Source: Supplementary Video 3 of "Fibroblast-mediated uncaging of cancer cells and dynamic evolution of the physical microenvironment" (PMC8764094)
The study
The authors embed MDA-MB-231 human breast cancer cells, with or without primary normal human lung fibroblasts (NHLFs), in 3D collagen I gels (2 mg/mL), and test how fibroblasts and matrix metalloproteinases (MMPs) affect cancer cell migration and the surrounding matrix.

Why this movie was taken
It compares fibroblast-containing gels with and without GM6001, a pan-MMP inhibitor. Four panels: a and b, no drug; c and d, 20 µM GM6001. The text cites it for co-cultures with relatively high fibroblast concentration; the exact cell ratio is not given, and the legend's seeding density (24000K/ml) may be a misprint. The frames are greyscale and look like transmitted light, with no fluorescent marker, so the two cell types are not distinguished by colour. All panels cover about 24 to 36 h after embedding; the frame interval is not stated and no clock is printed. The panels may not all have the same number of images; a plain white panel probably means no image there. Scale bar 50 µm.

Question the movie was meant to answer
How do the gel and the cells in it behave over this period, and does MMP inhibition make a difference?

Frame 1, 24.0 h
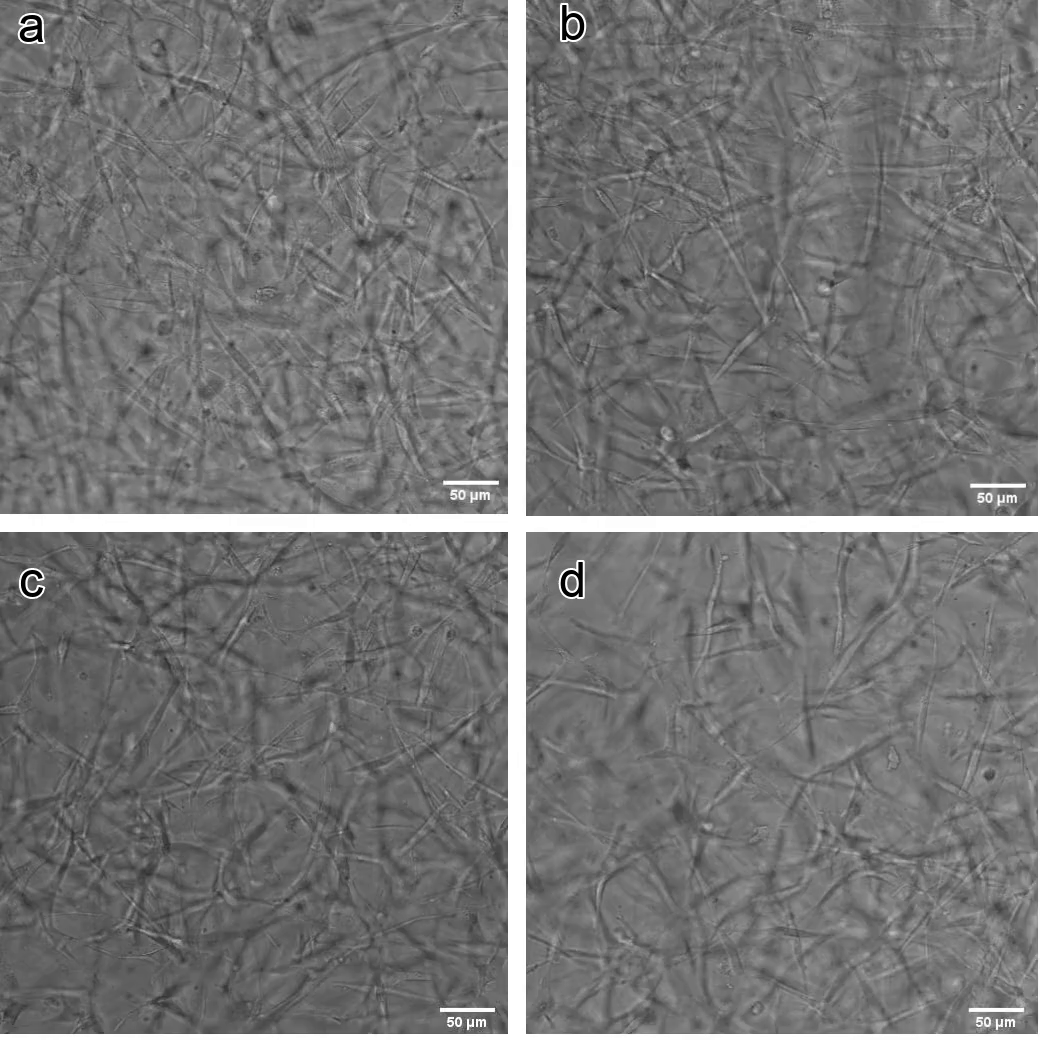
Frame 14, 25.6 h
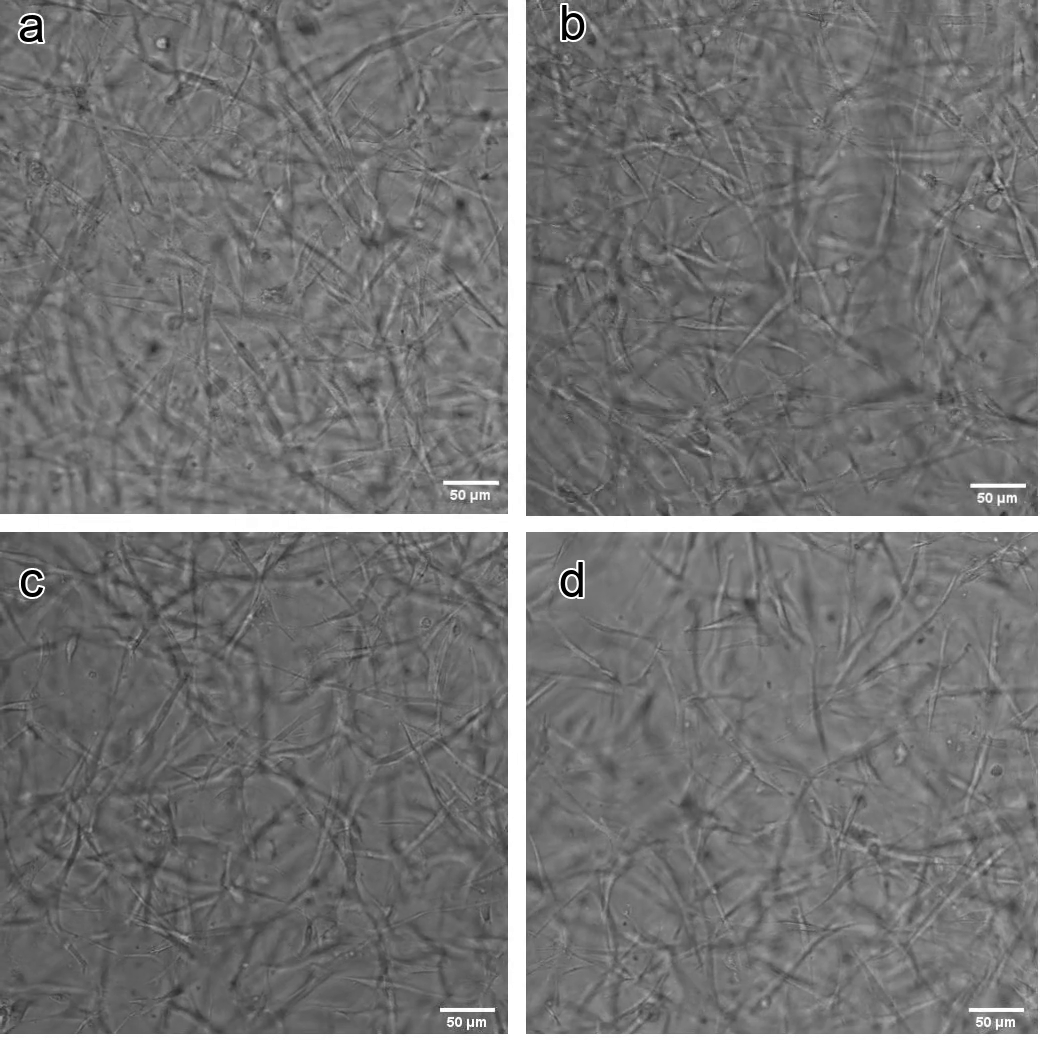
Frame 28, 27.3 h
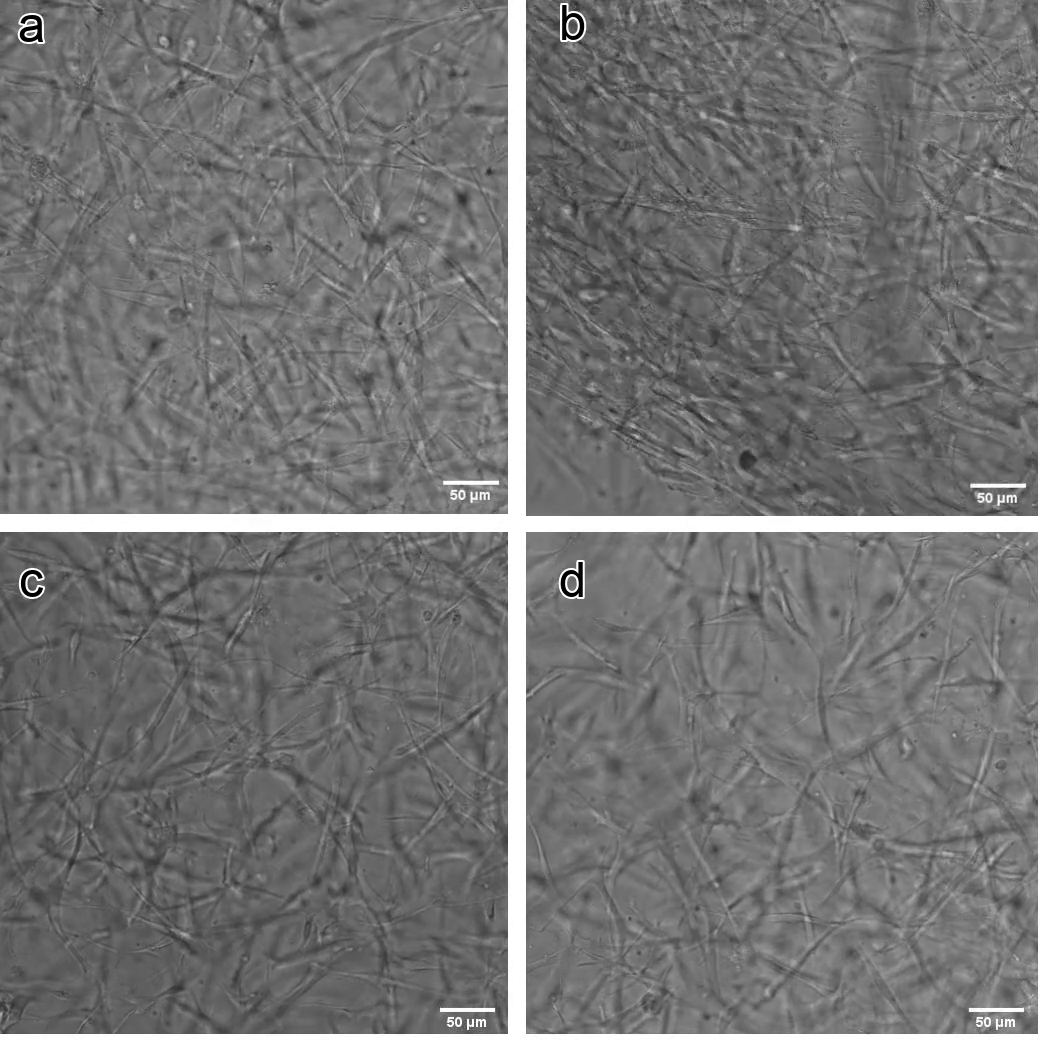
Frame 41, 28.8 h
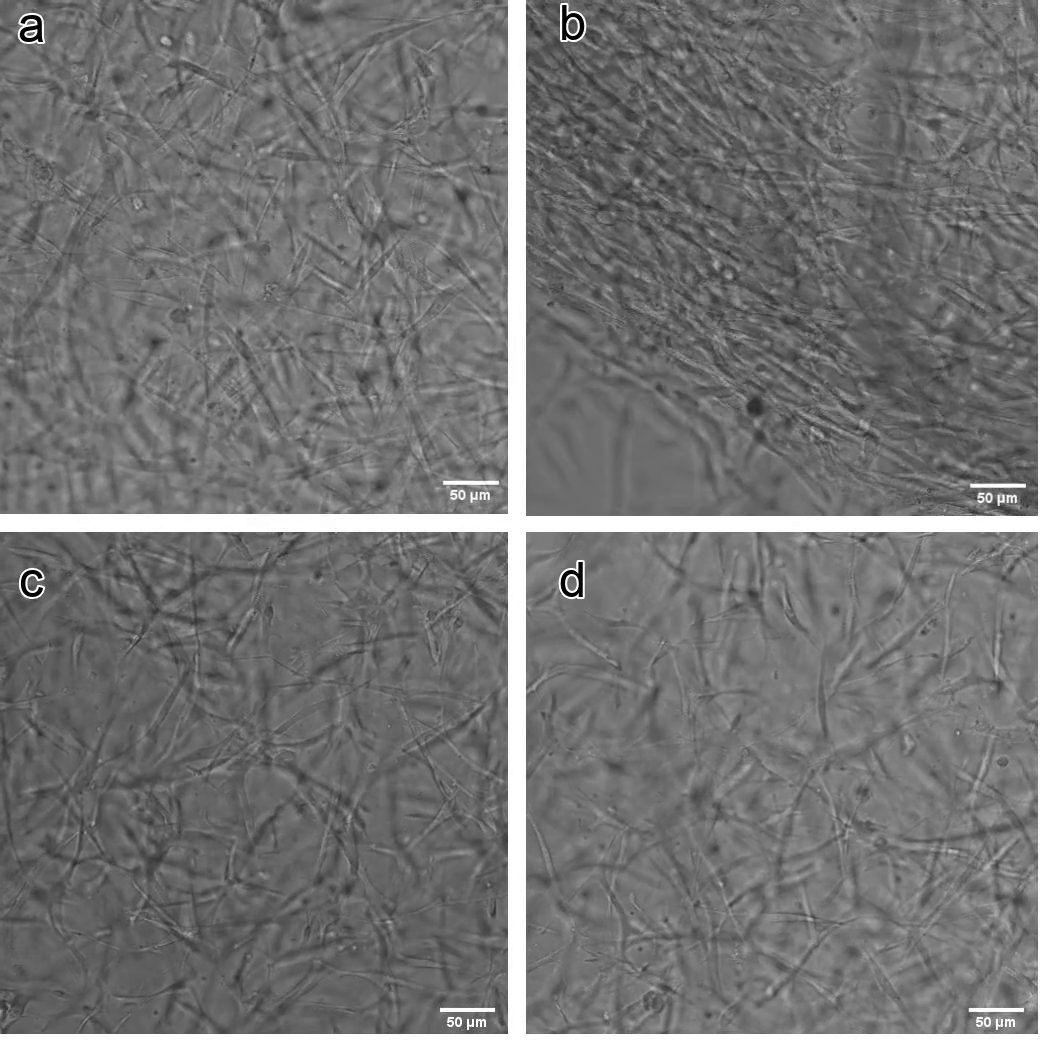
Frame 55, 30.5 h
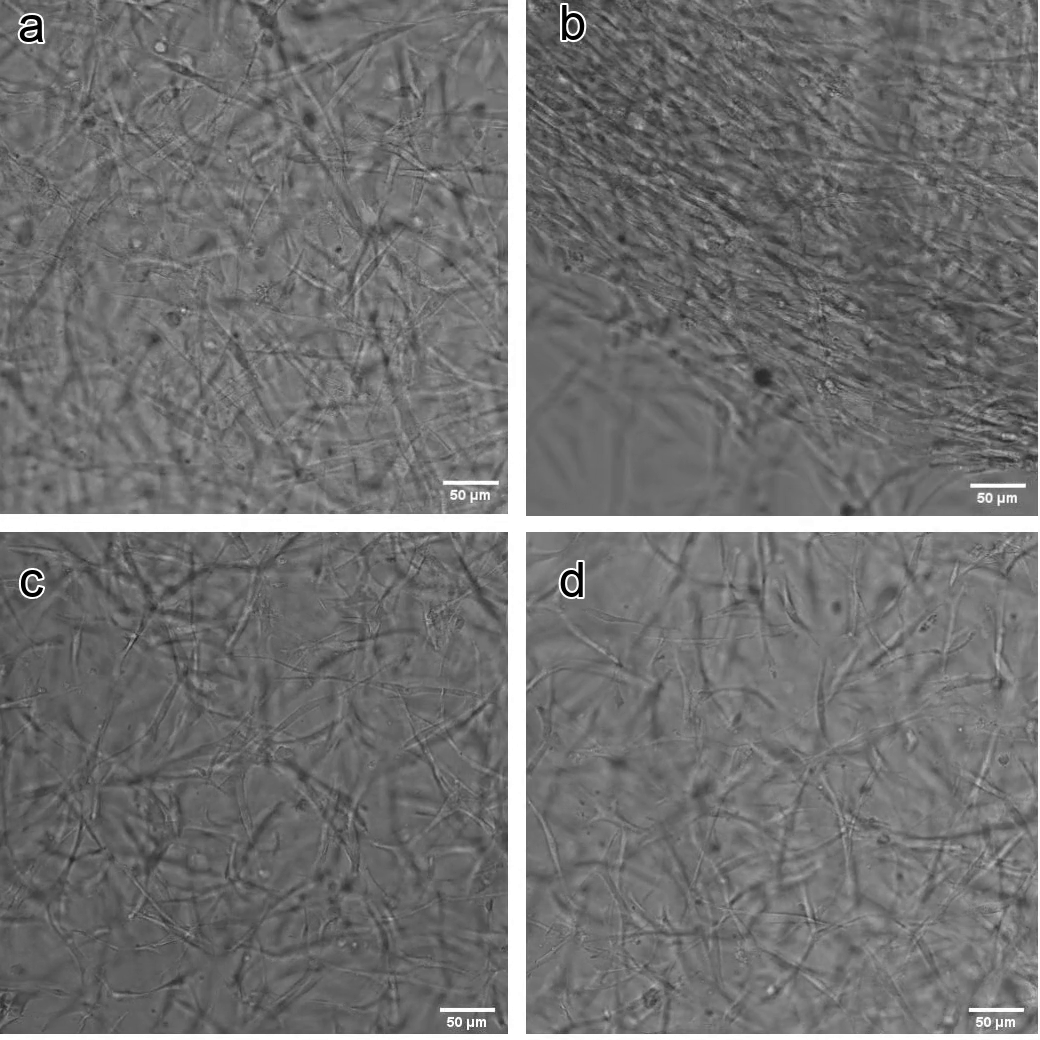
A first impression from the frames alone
The two untreated gels compact in different ways: runaway collapse with a late creep in b, delayed graded ramp in a. Seen: gel b is already deforming by 25.6 h, before any free margin is in view. It speeds up as the margin sweeps in (fastest near 27.8 h), then slows to a creep. Gel a stays quiet until about 31 h, then contracts with an ordered gradient and no comparable burst. Inference: slow pre-movement followed by a sudden sweep resembles creep failure of a loaded network or its anchorage, with MMPs perhaps lowering the threshold. Gel a may yield without detaching locally, or its field may lie far from a margin. The GM6001 gels could then be below threshold rather than lacking cell pull.

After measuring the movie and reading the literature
Two untreated gels compact on different schedules
In one movie, both untreated fibroblast-containing collagen gels shrank, one with a burst of about an hour and the other hours later and more gradually, while both drug-treated gels stayed still; why the two differ cannot be told from two fields of unknown position.

Fibroblasts pull on collagen, and a gel stuck to its well stores that pull as tension. The authors coated wells with polydopamine to anchor the gels. Here 2 of 2 untreated fields compact and 0 of 2 GM6001 fields do. The first reader proposed that the two untreated gels fail in different ways, one like creep rupture.

The tests that this idea needs cannot be run on this movie: distance from the margin, anchorage, load and replicates are all unrecorded. What can be measured is the time course.

I removed repeated frames (56 distinct images) and measured areal strain rate, which ignores uniform drift. On a clean image pair the method recovered imposed compaction to about 0.1% per step. Both treated panels gave close to zero.

The timing contrast is real. Gel b is already compacting at 2-3 %/h in the first hour, so its onset lies before the record. A burst follows around 27.4-28.2 h, seen in median speed (peak 39.5 µm/h), in a tracked margin body and in upper-field strain, then a decay to almost nothing by 35 h. Gel a stays near the control range until about 30 h, rises smoothly and peaks near 34 h. The burst lasts about 1.1 h below half-peak against 3.5 h in a.

Some results go against a clean contrast. The whole-field peak is the same in a and b, about -7.3 %/h, while the upper region of b peaks 1.5 to 2 times higher than a. The lower half of b shows no burst; I attribute that to the margin passing through, which I did not prove. Single steps in b swing from +4 to -25 %/h.

Do these differences mean two modes of failure? In b the tissue recedes from a visible margin; in a it moves towards a still region with material arriving from off-screen. Two fields cannot separate position from gel-to-gel timing, and the paper's day 3 spread shows that wells differ. The nearest known result is the fast-then-slow contraction of an anchored matrix after deliberate release (PMC6650198); it fits b in shape but not in its hour-long scale, and does not fit a. Creep failure predicts a rate rising as the inverse of remaining time; I saw no clear sign of it, without a formal fit.

The threshold idea for GM6001 is untested. Some treated wells shrink by day 7, which fits slow remodelling equally well.

The paper reports the compaction and its MMP dependence, but in what I read not these kinetics. I rate this an ordinary variation on a known process, with cause unknown.

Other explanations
1. Creep failure of a loaded network or anchorage (about 10%). For: slow movement precedes the burst in b, and b's speed rises over about 3 h. Against: the tertiary regime in gel failure has strain rate rising as 1/(time to failure) after a minimum (PMC10933735); inverse strain rate in b shows no clear straight decline, and a rises smoothly and turns over. No formal fit was made; the steps at 27.2-27.6 h are too noisy, and the load and start time are unknown. Not excluded.

2. Field position alone, with identical whole-gel kinetics in a and b (about 15%). For: the two flows have opposite geometry and no margin is seen in a. Against: in a, region fits agree in onset within about 0.6 h, though they overlap and the field is only about 0.4 mm wide, so this is weak. Distance from the margin cannot be measured in a.

3. Artefact of drift, focus or repeated frames (under 5% for the main contrast). Repeats were removed, uniform drift cancels in strain rate, c and d give about zero. Some features may still be artefact: focus change in a and a 31 µm/h spike near 32.5 h, and the +4 %/h step in b at 27.2 h.

4. GM6001 gels sit below a threshold rather than lacking pull. Untested here (0 of 2 treated fields compact in 12 h). Some treated 1:3 and 1:5 wells fall to about 0.7 of well area by day 7 (Fig 6b), so the block is not absolute; weaker or slower remodelling fits equally well.

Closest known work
Nearest: PMC6650198 (opened, passages). Anchored fibroblast matrices build tension and on release contract in two phases, fast then slow. Same: fast phase then slow tail (as in 1 of our 2 fields). Differs: release is deliberate, recoil is followed over minutes to 1 h. Left as new: only a measured strain-rate curve for 1 burst and 1 delayed ramp without manual release, cause unknown.

PMC6702460 and PMC7537788 (opened, passages): gels adhere to the well and are freed by hand; frequent imaging of microgels shows rapid initial contraction slowing after about 1 day. Differs: freed or free microgels, no cancer-cell co-culture in the passages read.

PMC5713897 (opened, passages): ilomastat (GM6001) inhibits Tenon fibroblast gel contraction over 7 days. Differs: daily areas, floating gels.

PMC10933735 (opened, passages): model of delayed gel failure with a finite-time singularity; not cell-loaded.

PMC11323005 (abstract opening only, a check, not opened): polydopamine used because tumour-cell forces disrupt the matrix.

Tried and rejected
Dense optical flow and the a check run printed nothing; block matching with sub-pixel fit replaced flow, and panel d's field was on disk for a check. Raw speed was rejected as main measure because it mixes translation, stage shift and compaction. Aligning a to b by a 6 h shift matched whole-field peak height but not shape; the equal height is itself fragile, because b's whole-field fit includes the unreliable lower half. Regional strain in b's lower half was set aside. A look at 1/rate gave no clear straight approach to failure, with no formal fit. Literature searches found no spontaneous-collapse time course of this kind, in titles and abstracts only.

